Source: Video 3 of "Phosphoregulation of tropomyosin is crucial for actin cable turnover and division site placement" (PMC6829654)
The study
The authors ask how phosphorylation of serine 125 affects Cdc8, the only tropomyosin (an actin-binding coiled-coil protein) of the fission yeast Schizosaccharomyces pombe, using yeast mutants and purified proteins.

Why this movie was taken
It is a cell-free test with an actin-severing drug, Swinholide-A (1 µM), added at t = 0. Purified rabbit muscle actin filaments (Alexa 488, magenta) lie on passivated glass and are imaged by TIRF microscopy. Cdc8 is labelled with an Atto dye (cyan); overlap of the two colours looks whitish. Left: actin alone. Centre: actin with wild-type Cdc8. Right: actin with Cdc8-S125E, a mutant that mimics constant phosphorylation. In the matching figure, actin is 125 nM, wild-type Cdc8 400 nM and S125E 1,200 nM. Each panel has its own clock; in the last frame they read 40, 372 and 392 s. The legend states 2 s per frame, which does not fit the centre and right clocks over 94 frames. Scale bars 5 µm.

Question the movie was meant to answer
How do the actin filaments in each of the three conditions respond to the drug over time?

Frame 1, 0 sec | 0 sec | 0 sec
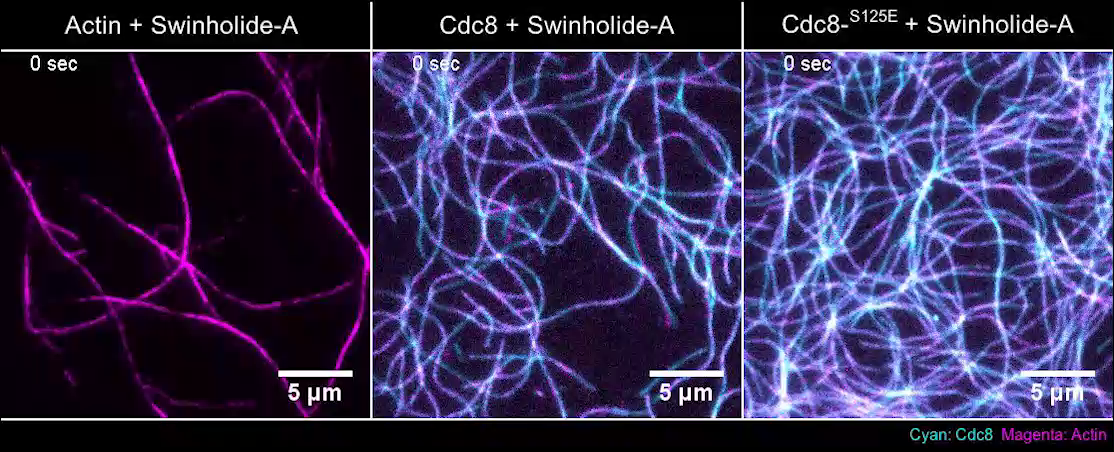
Actin subunits here are assembled into long helical filaments, and Cdc8 is the coiled-coil dimer that can line them. Tropomyosin dimers generally join end to end along the filament, each contact weak but the chain cooperative, so a continuous cable can stiffen actin and limit access by severing proteins such as cofilin. A negative charge at S125 would probably weaken that binding, which may be why three times more S125E than wild type was used, to give comparable coating. Swinholide-A, known from other work to bind two actin subunits at once, severs filaments and sequesters actin dimers. The test is therefore whether a Cdc8 coat, wild-type or phosphomimetic, delays this attack.

At time zero all three populations are still largely filamentous. Bare actin forms sparse, long filaments, some uneven or broken-looking along their length. In both Cdc8 conditions, tropomyosin signal follows actin along most filaments, so S125E clearly can decorate actin at this concentration, though a few stretches look actin-rich and may be less coated. The brightest strands and nodes are probably bundled or crossing filaments. The Cdc8 fields start much denser, so survival must be judged against each panel's own starting network.

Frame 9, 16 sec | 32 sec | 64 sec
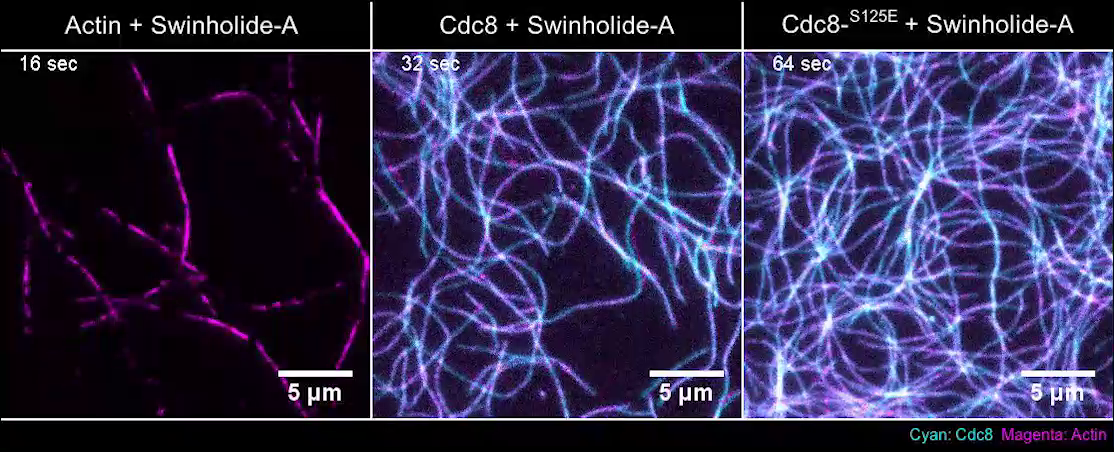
Swinholide-A is cutting bare actin along its whole length. Those filaments stay mostly continuous for about 6 s, then gaps open at many internal sites from about 8–10 s, and by 16 s most are rows of short, dimmer pieces. Breaks scattered mid-filament indicate severing rather than shrinkage from the ends alone. The pieces stay roughly aligned, probably held by the surface, and the thickest strands last longest, as expected if several filaments must be cut. Fading probably reflects lost fragments and subunits, perhaps with some bleaching.

Actin coated with wild-type Cdc8 keeps its network through 32 s, and S125E-coated actin through 64 s, with Cdc8 still along the filaments. Loose wild-type filaments bend and shift, without widespread fragmentation. Both coats therefore appear protective despite two to four times longer exposure, probably by hindering drug access or bracing neighbouring subunits. Some actin-rich stretches I called less coated change from frame to frame, so they may instead be filaments moving between channel exposures.

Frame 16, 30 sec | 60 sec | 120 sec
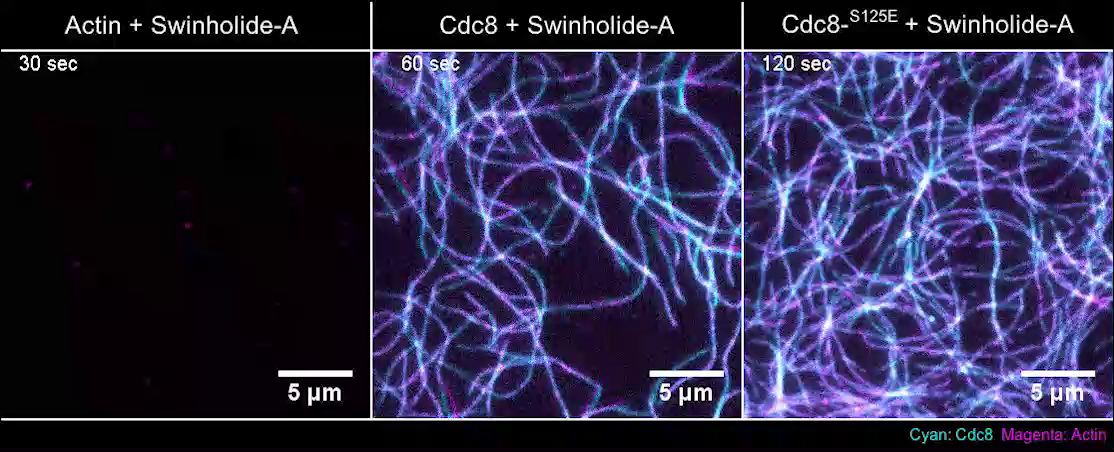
Bare actin is now essentially gone: severing has run to completion within 30 s of drug addition. The rows of pieces thin out by 20 s, when even the thick strands break into segments. By 24 s most are faint, and only a few stubs last to 26–28 s before just specks remain. Each cut leaves shorter pieces, which probably hold the surface less well and drift out of the TIRF layer, or are dismantled into drug-bound dimers. Coated actin, carrying the same dye, stays bright over as many frames, so bleaching is an unlikely main cause, if illumination was matched.

Wild-type Cdc8 still lines an almost unchanged network at 60 s, twice the time that eliminated bare actin. S125E-coated actin also persists at 120 s, but Swinholide-A has begun to cut it. One thin filament that ran unbroken between two bundles ends short of its partner by 80 s, another opens an internal gap by 112 s, and by 120 s free ends per filament length have nearly doubled. This does not yet show weaker protection, because S125E-coated actin was still intact at 64 s, the exposure comparable with wild type now.

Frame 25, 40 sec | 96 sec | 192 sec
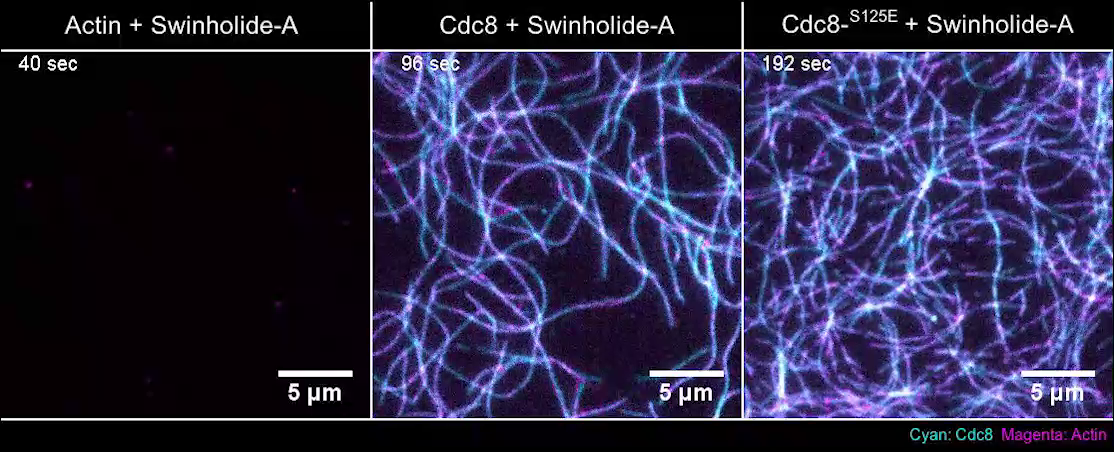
Swinholide-A is now slowly cutting the S125E-coated network. Between 120 and 192 s, gaps and free ends multiply along thin filaments, and more of them become short, roughly aligned segments. The change is gradual, with no sudden collapse like that of bare actin, and the thick strands, nodes and some long filaments persist. The remaining pieces still carry Cdc8-S125E in about the same proportion to actin, so the coat has not come off wholesale before cutting. Severing probably starts where a tropomyosin dimer briefly detaches or the end-to-end chain is interrupted, exposing a few actin subunits to the drug; each cut would also create new chain ends, though gaps this small cannot be resolved here.

Wild-type Cdc8 still lines long, continuous filaments at 96 s, which mainly bend and shift, with no rise in free ends since drug addition. S125E-coated actin had already shown its first breaks between 80 and 112 s, so this gives a first time-matched hint that the phosphomimetic protects less. The difference is still small at this exposure. Bare actin leaves only specks, and its panel stops at 40 s.

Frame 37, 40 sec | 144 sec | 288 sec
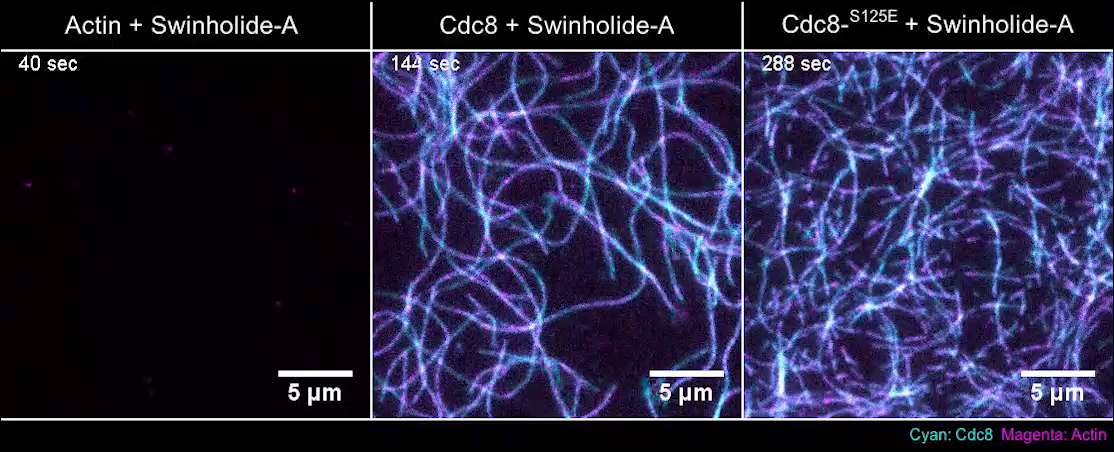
Swinholide-A keeps cutting the S125E-coated network between 192 and 288 s, filament by filament. One long, well-coated filament shows the process. It is continuous at 192 s and opens an internal gap of roughly 1 µm by about 224–232 s, and the longer of its two pieces is cut again by 280 s. The pieces stay roughly in line and all still carry Cdc8-S125E. The first gap hardly widens, so its new ends seem fairly stable, but the coat that slows end loss does not prevent another internal cut. Elsewhere, thin filaments become shorter pieces, while thick strands and nodes persist.

Wild-type Cdc8 still lines long, mostly continuous filaments at 144 s. Loose ones shift, but total filament length and the density of free ends are about what they were at 0 s. S125E-coated actin had passed 120–144 s with clearly more free ends than it started with, which strengthens the hint that S125E protects less, despite its threefold higher concentration. The denser S125E network and its differing starting filaments still limit that comparison.

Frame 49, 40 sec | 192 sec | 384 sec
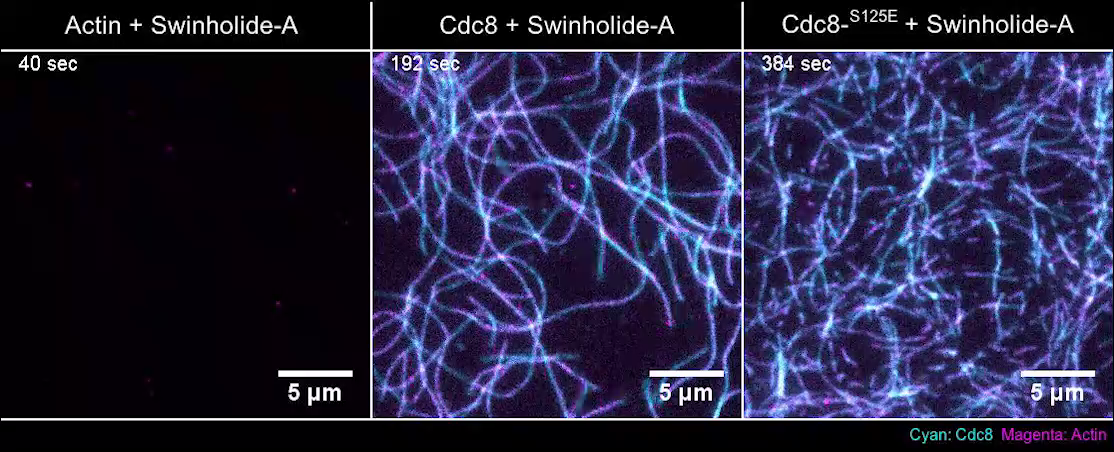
Swinholide-A continues to sever S125E-coated actin but barely touches the wild-type-coated network. Between 288 and 384 s, S125E filaments break down further into short segments, some in rough rows that still trace the parent filament, while thick strands and nodes survive. The segments still carry Cdc8-S125E, so cutting does not require the whole coat to come off; brief local gaps in it remain the likeliest entry points.

Wild-type Cdc8 still lines long, continuous filaments at 192 s. Loose ends swing back and forth, probably by thermal motion, yet keep about the same length, so neither cutting nor end loss is obvious. One tip looks actin-rich, perhaps because the last subunits lack a full tropomyosin dimer. At this same exposure, S125E-coated filaments already had many gaps, which strengthens the hint that the phosphomimetic coat protects less well, probably because its dimers bind more weakly or detach more often. The different starting networks still limit this comparison.

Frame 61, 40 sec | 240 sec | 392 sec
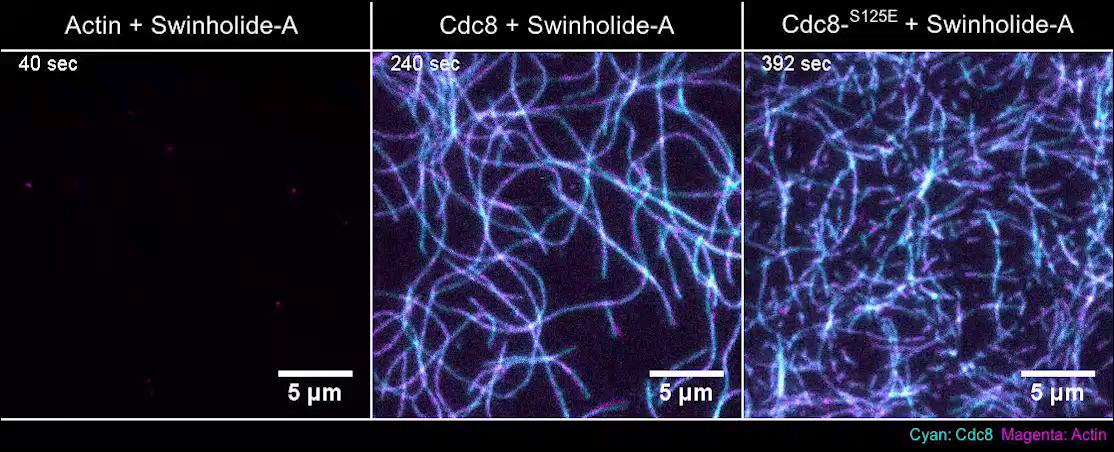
Wild-type Cdc8 still shields its actin network from Swinholide-A at 240 s. Long filaments remain continuous, and several free-ended ones swing while keeping nearly the same length, so end loss is slow at most. By 200 s, a Cdc8-coated piece about 2 µm long appears against a long filament bordering the open area and stays there, hardly shortening, through 240 s. That filament remains continuous, so the piece probably drifted in from solution or swung into the TIRF layer and stuck; it may be a product of rare severing elsewhere, but its origin is not visible. In the lower network, two free ends cross near their tips and together look like one hooked filament until about 228 s. By 236 s one of them is gone from the crossing, probably swung aside, though a cut near its base is possible. The other keeps its length of about 4 µm.

The actin-rich tip I noted earlier shifts sideways and varies between exposures, so movement between channels explains it at least as well as a missing dimer.

The S125E panel stops at 392 s, with its filaments heavily fragmented but still coated. At 240 s, S125E-coated actin had nearly three times its starting density of free ends, whereas wild type at 240 s has no more than it began with, again favouring stronger protection.

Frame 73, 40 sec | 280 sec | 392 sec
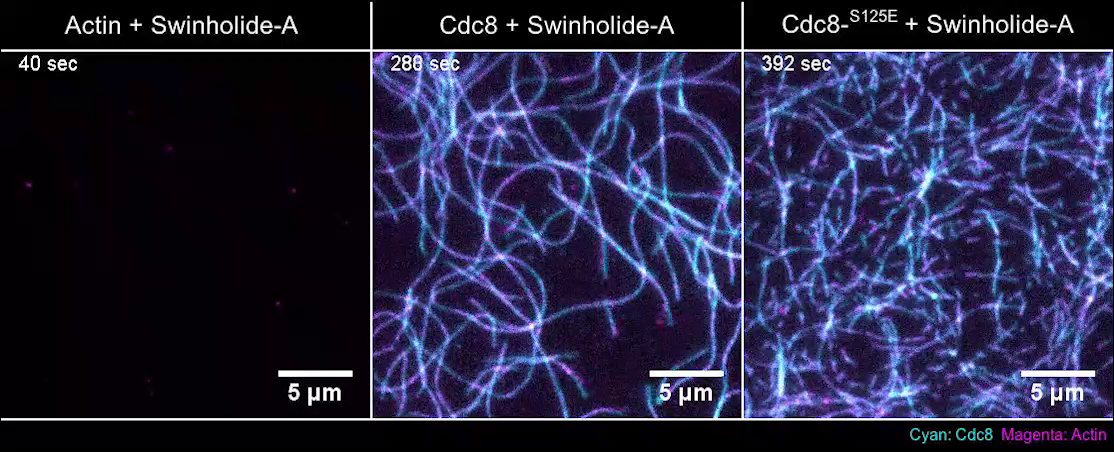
Wild-type Cdc8 continues to protect actin: its panel now reads about 288 s, and the long filaments crossing and bordering the open area remain continuous, with no clear new internal cut. Several free ends swing or briefly curl, then straighten again with nearly unchanged length, so these are thermal movements of intact filaments rather than severing. The lack of visible shortening also argues against rapid subunit loss from the ends.

The short piece resting against the long filament barely moves or shortens, yet its outer tip stays actin-rich in most exposures. Channel-to-channel movement explains this less well than it did for the swinging tips; a few terminal subunits may lack Cdc8, although a small actin aggregate there is also possible.

S125E-coated actin was already widely fragmented at 288 s, so this matched exposure further supports weaker protection by the phosphomimetic, within the limits of the different starting networks. The other two panels are held on their last frames and add nothing new.

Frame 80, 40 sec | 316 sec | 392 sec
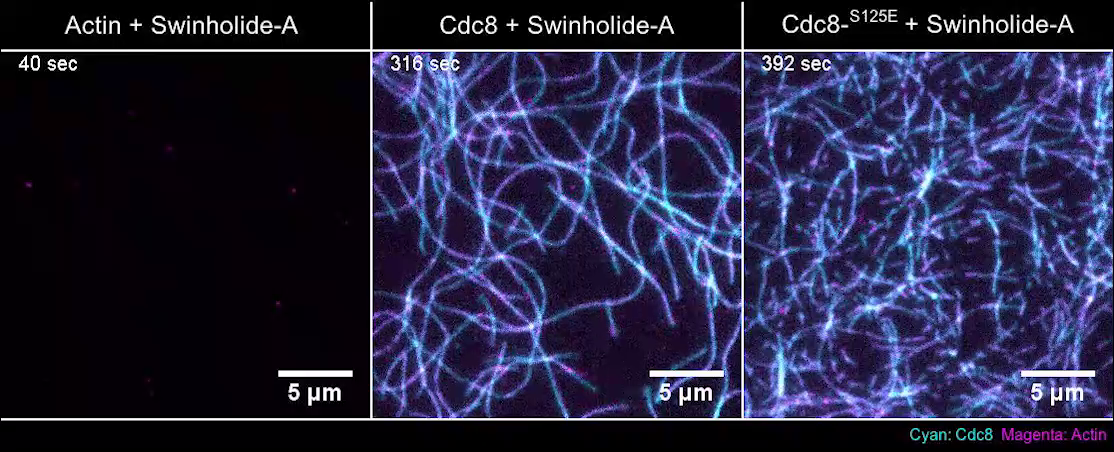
Wild-type Cdc8 still blocks most Swinholide-A severing, and its network is nearly unchanged from about 288 to 316 s. The long filaments around the open area stay continuous, and those looping through the centre bend and slide across one another without a clear lasting gap. Free ends in the lower network swing and straighten, again without obvious shortening. Cdc8 remains along these filaments, so the coat probably holds, or dimers that leave are replaced before the drug can exploit the gap; equilibrium labelling like this cannot show that exchange.

The short piece on the long filament keeps its length and its actin-rich tip. The neighbouring long filament also shows an actin spot at its tip until about 296 s, first to one side of the Cdc8 signal and then on it. By 316 s the tip is a single coated line again. This is probably the same tip caught in two positions as it swung between exposures, so it signals neither a released fragment nor coat loss. The other two panels remain held on their last frames.

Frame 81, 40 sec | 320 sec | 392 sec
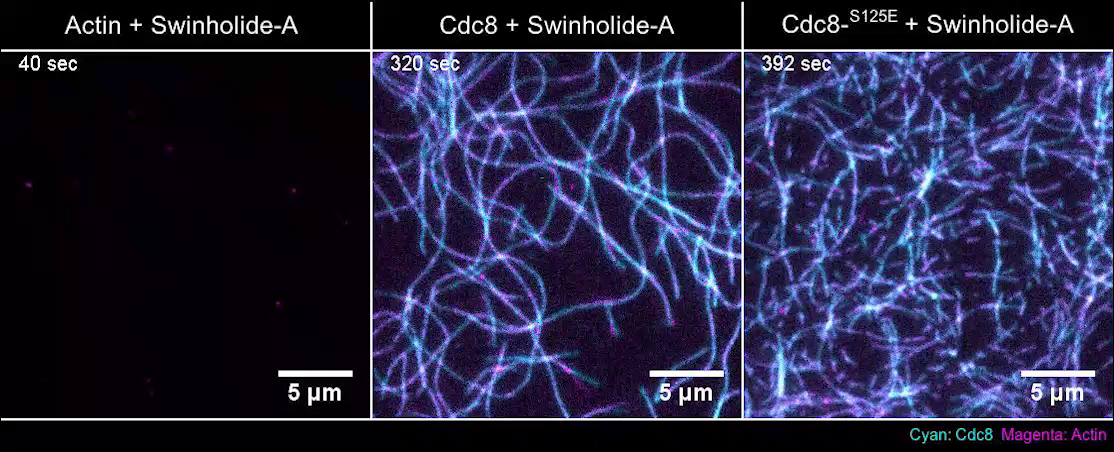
Wild-type Cdc8 keeps its actin network intact over these 4 s, and the changes look like thermal motion rather than severing. The long filaments around the open area remain continuous and coated, and a short side-branching end bends at its tip without clearly losing length. Among the central loops, a thin strand, stronger in Cdc8 than in actin, was already present at 316 s; its upper part now lies nearer the end of the neighbouring long filament. It spans the same gap with about the same brightness, so a loose coated filament has swung a short distance, and nothing has been assembled or lost.

The short piece on the long filament keeps its length, but Cdc8 signal now lies beside and slightly beyond its actin-rich spot. That weakens my earlier suggestion of bare terminal subunits; small movements between exposures, or a small actin aggregate stuck to it, fit better. The other panels remain held on their last frames.

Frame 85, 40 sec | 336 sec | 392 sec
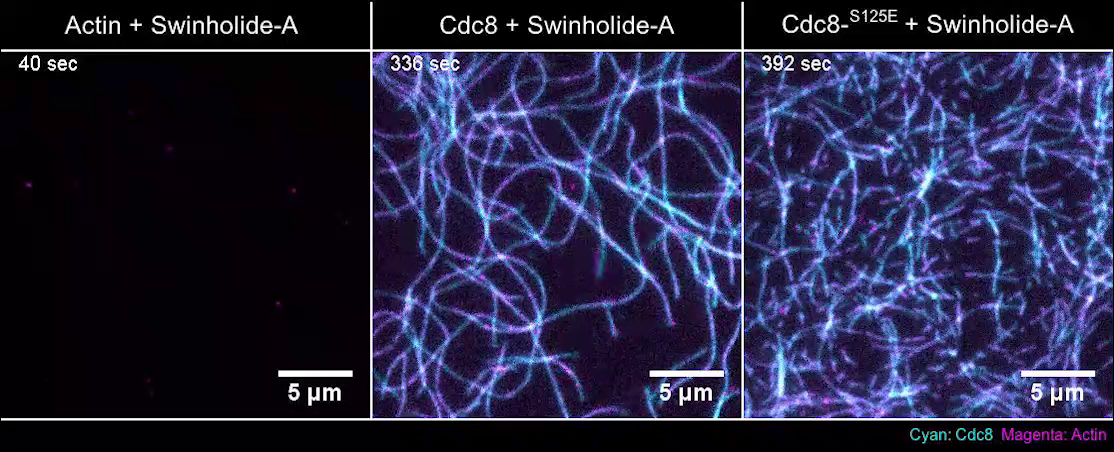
Wild-type Cdc8 still holds off Swinholide-A at 336 s: the long filaments around the open area stay continuous and coated, and no clear new cut appears. The changes are in loosely held ends. One end crossing beneath a long filament swings sideways while keeping roughly the same length, and another in the lower network straightens and then curves by 336 s. At 324 s the tip of a long filament shows its Cdc8 signal displaced to one side, but the tip is back in line by 328 s, so it flexed rather than being severed.

In the swinging end, actin and Cdc8 appear side by side at 332 s, although one coats the other. This supports movement between channel exposures, rather than local coat loss, as the cause of such colour separation at moving tips. The short attached piece hardly changes, so its ends are losing few subunits, if any. The other panels remain held.

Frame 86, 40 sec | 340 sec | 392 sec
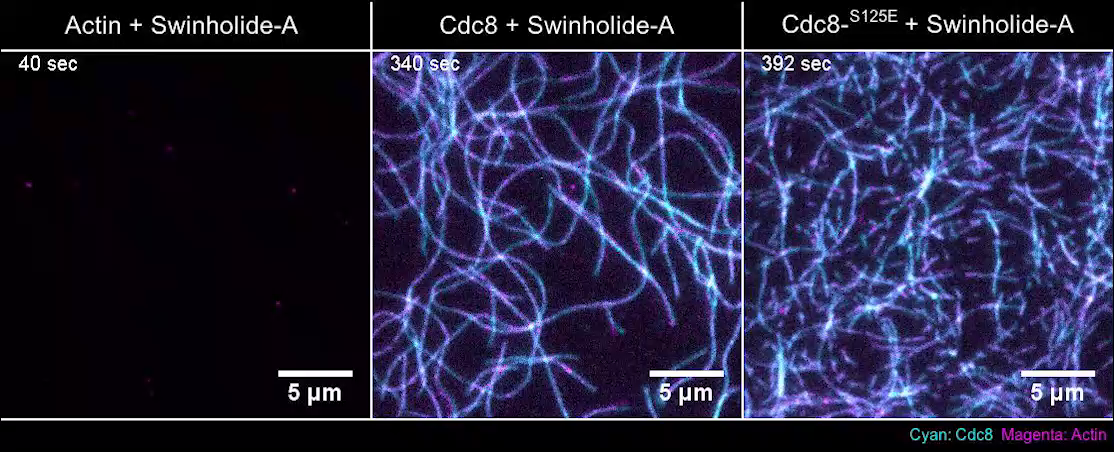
Wild-type Cdc8 still protects its network, and over these 4 s the filaments flex without any clear new cut. The long filaments bordering the open area remain continuous and coated. The free end in the lower network that had curved by 336 s is straight again, with about the same reach, so it bent reversibly under thermal motion.

The end hanging beneath the long filament, whose actin and Cdc8 lay side by side at 332–336 s, now shows both along the same line. This supports movement between exposures rather than coat loss. The opposite happens in the short attached piece: its base stays put and coated, but its tip splits into an actin spot and a Cdc8 spot side by side, probably because only the tip is swinging. An actin-rich spot along the straightened end persists in both frames, so it is less easily explained by motion; it may be a small stuck aggregate or a local coat gap, but no break has opened there. The other panels remain held.

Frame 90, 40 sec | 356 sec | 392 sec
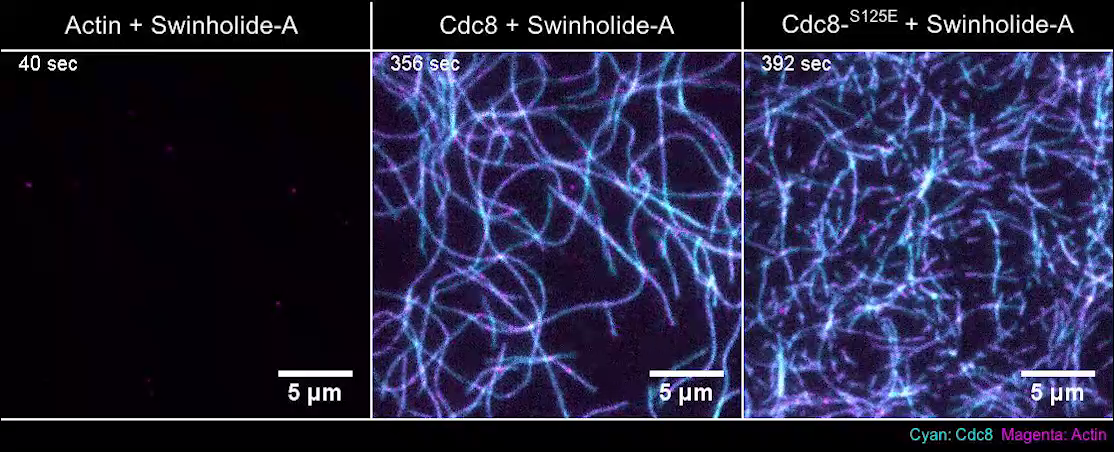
Wild-type Cdc8 keeps its actin filaments whole from 340 to 356 s, with no clear new cut. The long filaments around the open area stay continuous and coated. The end hanging beneath one of them swings progressively from one side to the other over the 16 s, while its length hardly changes. Such pivoting about a held point fits thermal motion of an intact filament and argues against appreciable subunit loss from that end.

The short attached piece, whose tip showed separated actin and Cdc8 at 340 s, straightens by 344 s and keeps its base in place, which supports a swinging tip rather than coat loss. A separate actin speck without visible Cdc8 stays fixed between central filaments, so it is probably a stuck aggregate.

Wild type is now close to the S125E panel's full exposure, yet lacks its widespread fragmentation, strengthening the case for better protection despite the different starting networks. The other panels remain held.

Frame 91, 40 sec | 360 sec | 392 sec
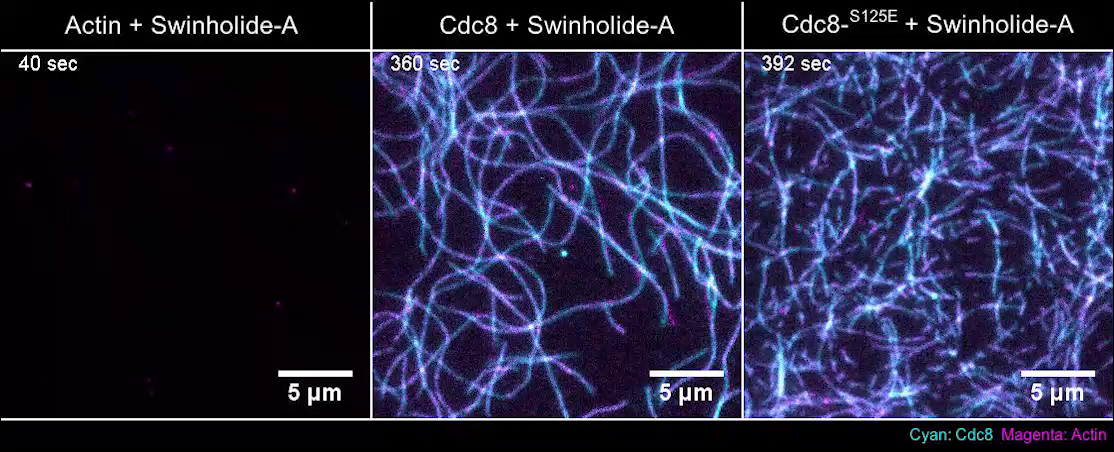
Wild-type Cdc8 still protects its filaments at 360 s: those around the open area remain continuous and coated, with no clear new cut in these 4 s. Their free ends keep flexing. One long filament's tip now splits into an actin image and a Cdc8 image, angled apart but reaching about equally far. It was a single coated line at 356 s, so it probably swung between channel exposures rather than losing its coat. The short attached piece bends sharply from its held base without obvious shortening, again consistent with thermal motion.

A compact, bright, Cdc8-rich spot appears in the open area, where nothing lay at 356 s. It is probably a tropomyosin aggregate, perhaps carrying a little actin, that has drifted into the TIRF layer; one frame cannot tell whether it has attached to the glass. A coiled-up coated fragment is possible, but no neighbouring filament has visibly lost a piece, so the spot is not evidence of severing. The other panels remain held.

